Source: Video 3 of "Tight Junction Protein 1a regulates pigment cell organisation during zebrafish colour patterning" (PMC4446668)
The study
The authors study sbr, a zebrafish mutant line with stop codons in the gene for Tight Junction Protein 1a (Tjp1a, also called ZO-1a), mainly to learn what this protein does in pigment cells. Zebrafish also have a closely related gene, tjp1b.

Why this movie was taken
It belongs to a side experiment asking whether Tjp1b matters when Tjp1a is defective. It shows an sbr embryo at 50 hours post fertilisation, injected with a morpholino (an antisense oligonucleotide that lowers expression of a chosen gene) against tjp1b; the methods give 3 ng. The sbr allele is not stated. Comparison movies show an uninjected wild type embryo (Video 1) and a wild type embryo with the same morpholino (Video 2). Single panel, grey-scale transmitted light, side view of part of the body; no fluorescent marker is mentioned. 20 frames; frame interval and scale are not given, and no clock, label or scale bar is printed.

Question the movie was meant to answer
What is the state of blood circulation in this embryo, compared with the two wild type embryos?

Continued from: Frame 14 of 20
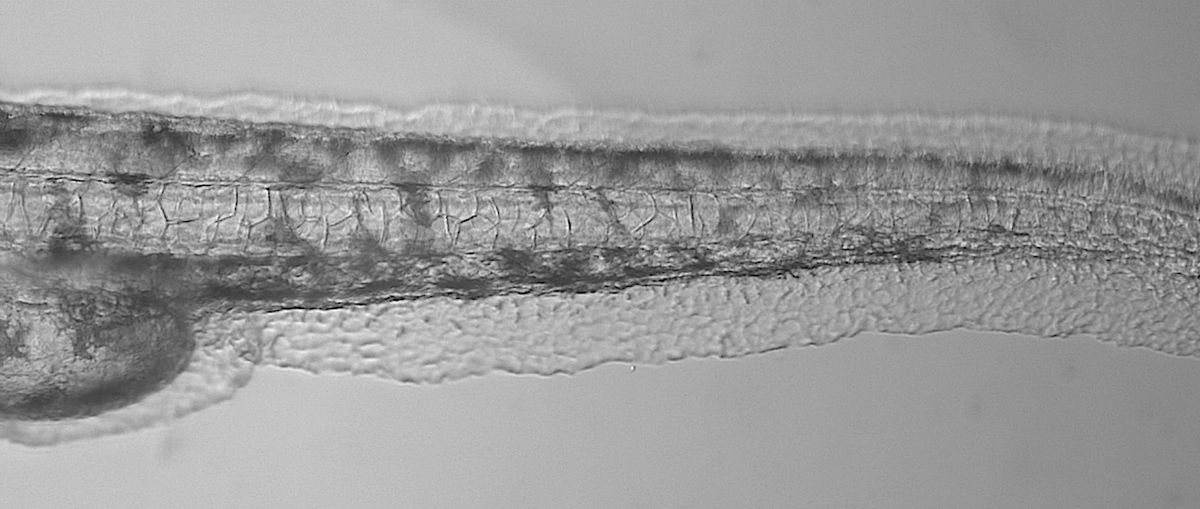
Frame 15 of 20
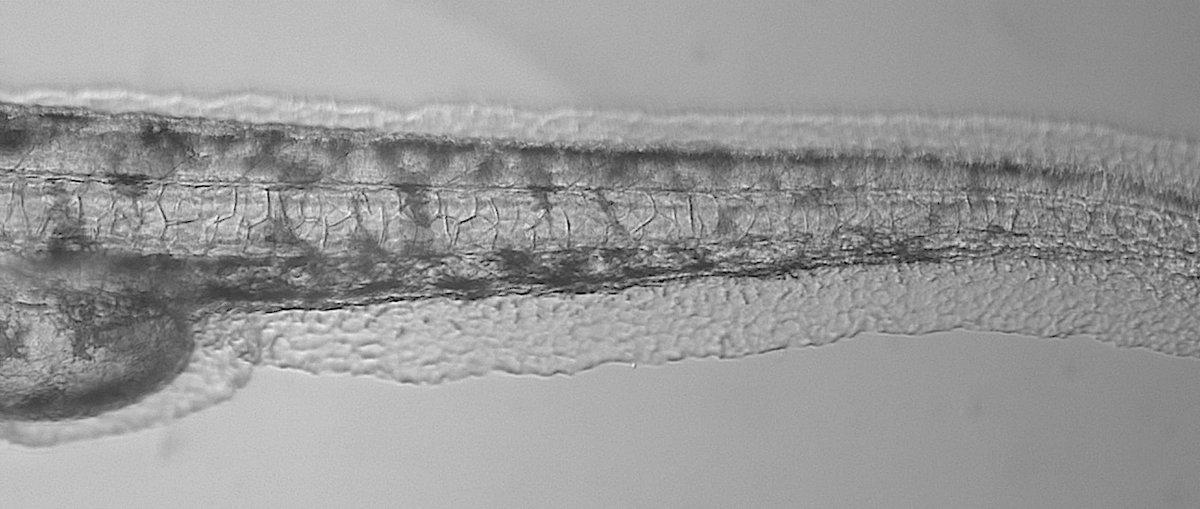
The embryo still moves no visible blood. The ring-like profile near the front of the tail and the pale cells between neighbouring melanophores match the previous frame closely, and no cell crosses the notochord or follows the segment boundaries. The particle by the ventral fin margin shifts slightly, so time has passed.

The heart offers another possible route to this state. Besides tight junctions, Tjp1 proteins bind connexins, the proteins of the gap junctions that pass each beat's electrical signal between heart muscle cells. In adult mice, removing ZO-1 from heart muscle disturbs conduction through the atrioventricular node. Losing both zebrafish paralogues could therefore, as a guess, uncouple or weaken the beat even if the vessels were open. The absence of any visible pulse in the tail fits that, but fits blocked vessels equally well; only a view of the heart would separate them.

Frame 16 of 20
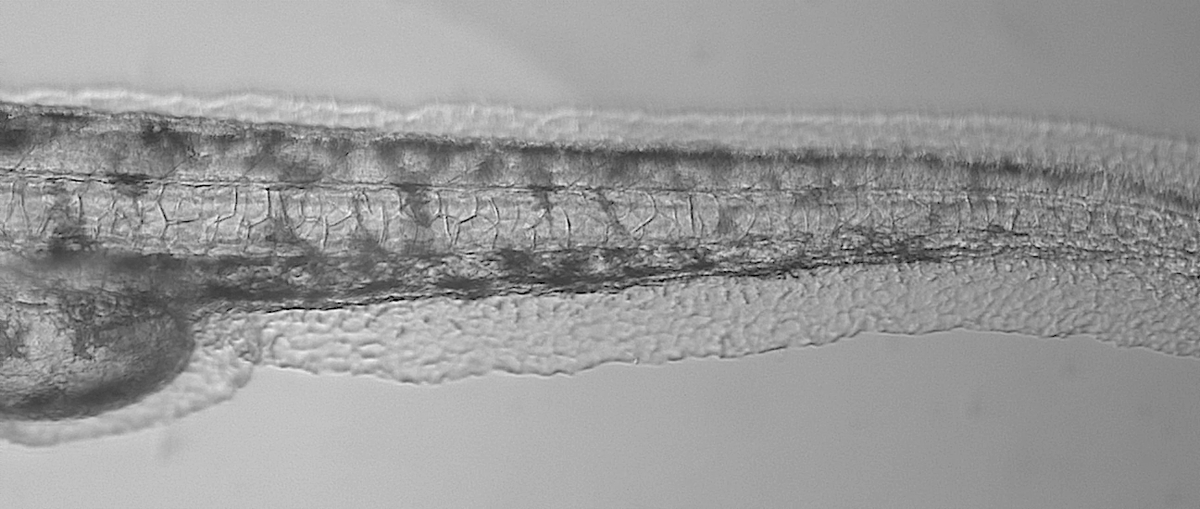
The embryo still moves no visible blood. Near the front of the tail, the ring-like profile, the small bright cells between the melanophores and the notochord walls all keep their places, and no cell follows the segment boundaries. The particle in the medium drifts on to overlap the ventral fin margin, so time passed while the tissue stayed still.

The stillness contrasts with how well some tissues hold together. The notochord's vacuolated cells remain inflated and sharply walled, so reducing both Tjp1 proteins has not caused a general loss of tissue integrity. Circulation may be more sensitive because it needs heart and vessels to work together, though this is a guess. Tjp1b knockdown may also be incomplete, and depending on the sbr allele some Tjp1a function could persist, so the intact tissues do not show that they can do without these proteins.

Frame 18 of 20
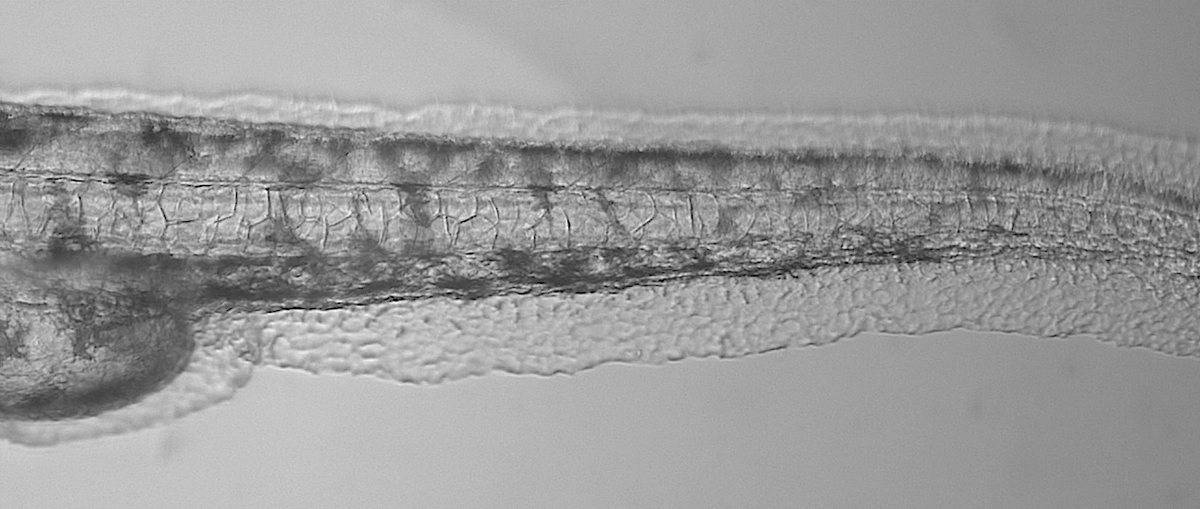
The embryo still moves no visible blood: behind the yolk, the ring-like profile and its bright neighbours keep the same arrangement through frame 18, and nothing follows the segment boundaries. The same particle from the medium now lies across the edge of the ventral fin fold and keeps drifting dorsally; it came from outside, so it is neither a blood cell nor a shed skin cell, and it confirms that time is passing.

If flow is truly absent, the effects could reach beyond oxygen delivery. In other zebrafish embryos without a heartbeat, the loss of flow lowers klf2a in the trunk vessels and reduces the stem-cell markers runx1 and cmyb (PMC4624238), as expected if blood stem cell formation from the dorsal aorta depends on flow. Some vessel or blood defects in this embryo could therefore follow from the missing flow rather than directly from losing Tjp1. Nothing here shows such defects, but it is a reason not to read vessel condition alone as the primary cause.

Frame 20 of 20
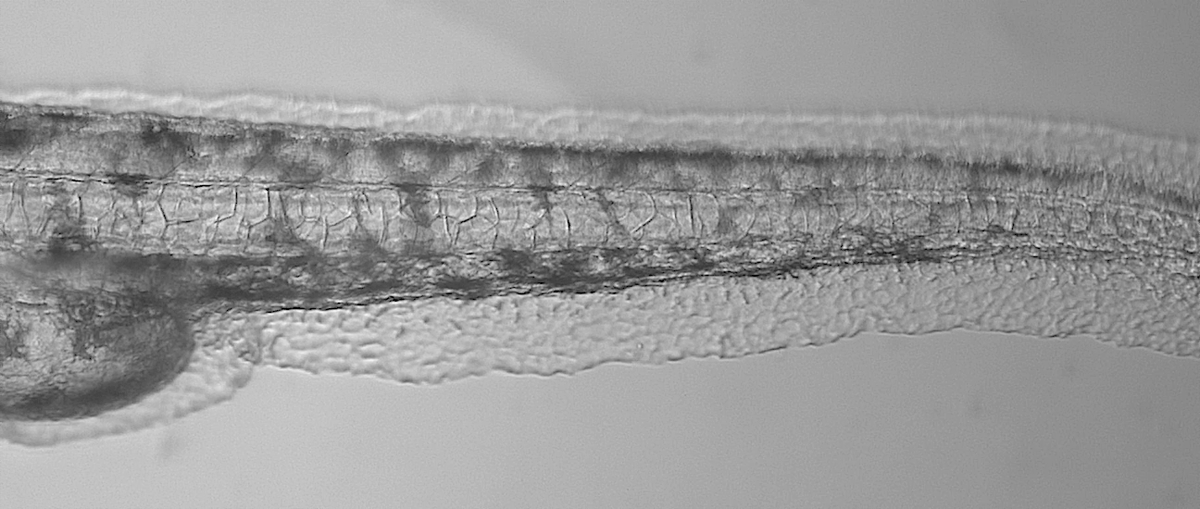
The embryo reaches the last frame with no visible blood flow in the trunk or tail. Between the notochord and the yolk, and among the melanophores behind it, the same profiles hold their places, with no streaming or local rocking. The particle over the ventral fin fold is still drifting dorsally, so time passes to the end; the frame interval remains unknown, and plasma without cells could still move unseen.

The body axis, notochord and pigment pattern persist, so this looks like a circulation failure in an otherwise largely formed embryo. The two wild type embryos, uninjected and injected, do show red cells streaming through the aorta, the caudal veins and many intersegmental vessels. The simplest reading is therefore that Tjp1a and Tjp1b cover for each other in something circulation needs. Uninjected sbr siblings and a tjp1b mutant would be needed to exclude an effect of sbr alone or morpholino toxicity in a sensitised embryo. Heart, vessels or red cell supply could each be at fault.

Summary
In a normal zebrafish at 50 hours, the heart pushes red cells tailward through the dorsal aorta and caudal artery, and veins below return them. Tjp1 scaffolds tie junctions to actin, so losing both paralogues could affect heart, vessels or epithelia. This embryo has built a body axis, a vacuolated notochord and pigment, yet from frame 1 to frame 20 no red cells visibly move. The rounded profiles behind the yolk keep their neighbours throughout, nothing moves across the clear notochord region, and no pulse rocks the vessel region against its surroundings. The body only shifts as one piece, by less than a fiftieth of the notochord's depth, which could be vibration. Skeletal muscle does not twitch, probably because of anaesthetic.

A particle in the medium drifts in every part of the movie, from below the ventral fin in frame 1 to its margin by frames 15 and 16, then over the fin fold to frame 20. Time therefore passes while the tissue stays still, though its length in seconds is unknown. The notochord and fin fold do not break down.

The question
Red cell circulation is not detectable in the trunk or tail in view of this sbr embryo with tjp1b knocked down. The two wild type embryos differ plainly: in both, uninjected and morpholino-injected, red cells stream through the aorta beneath the notochord and the caudal veins, and file through many intersegmental vessels, despite melanophores over the same region. Pigment therefore cannot explain the absence here. Video 2's caption reports normal flow in 53 of 53 injected wild types, so this morpholino alone does not stop circulation. Loss of both Tjp1 proteins is the simplest explanation, but uninjected sbr siblings are needed to exclude the mutation alone, and one embryo does not show how often this happens. Cell-free plasma would be invisible. The heart is out of view, so the movie cannot separate a failing heart, closed vessels and too few red cells. Heavy anaesthesia can also stop flow in zebrafish (PMC4624238); the dose is not given.

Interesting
1. The ventral fin fold epidermis is pebbly with a ragged margin, while both wild type fins, in similar transmitted light, have smooth edges. Rounded cells could mean weakened junctions or osmotic stress. I am fairly sure of the difference, unsure of the cause. Test: stain E-cadherin, actin and Tjp1 in all genotypes, with tjp1b mRNA rescue.

2. The yolk ends blunt and rounded, while in both wild types it tapers toward the vent; its depth farther forward is similar. This could mean developmental delay or disturbed yolk shaping, possibly from the yolk's actin-linked surface layer. I am fairly sure of the shape, unsure of the meaning. Test: film whole siblings from 18 hours and compare tjp1a;tjp1b double mutants with morphants.

3. The tissue holding the caudal vessels looks shallow. Behind the vent it is a little less deep than the notochord, but clearly deeper than the notochord in both wild types, where the caudal veins occupy its lower part. No packed red cells are evident. The vessels may be collapsed, unfilled or underdeveloped; since flow helps build the caudal vein plexus (PMC8564058), this could be a consequence of missing flow. I am fairly sure of the depth, unsure of the cause. Test: image gata1 and kdrl reporters in pigment-free embryos from 24 hours, film the heart, and inject dye to check that vessels are open.

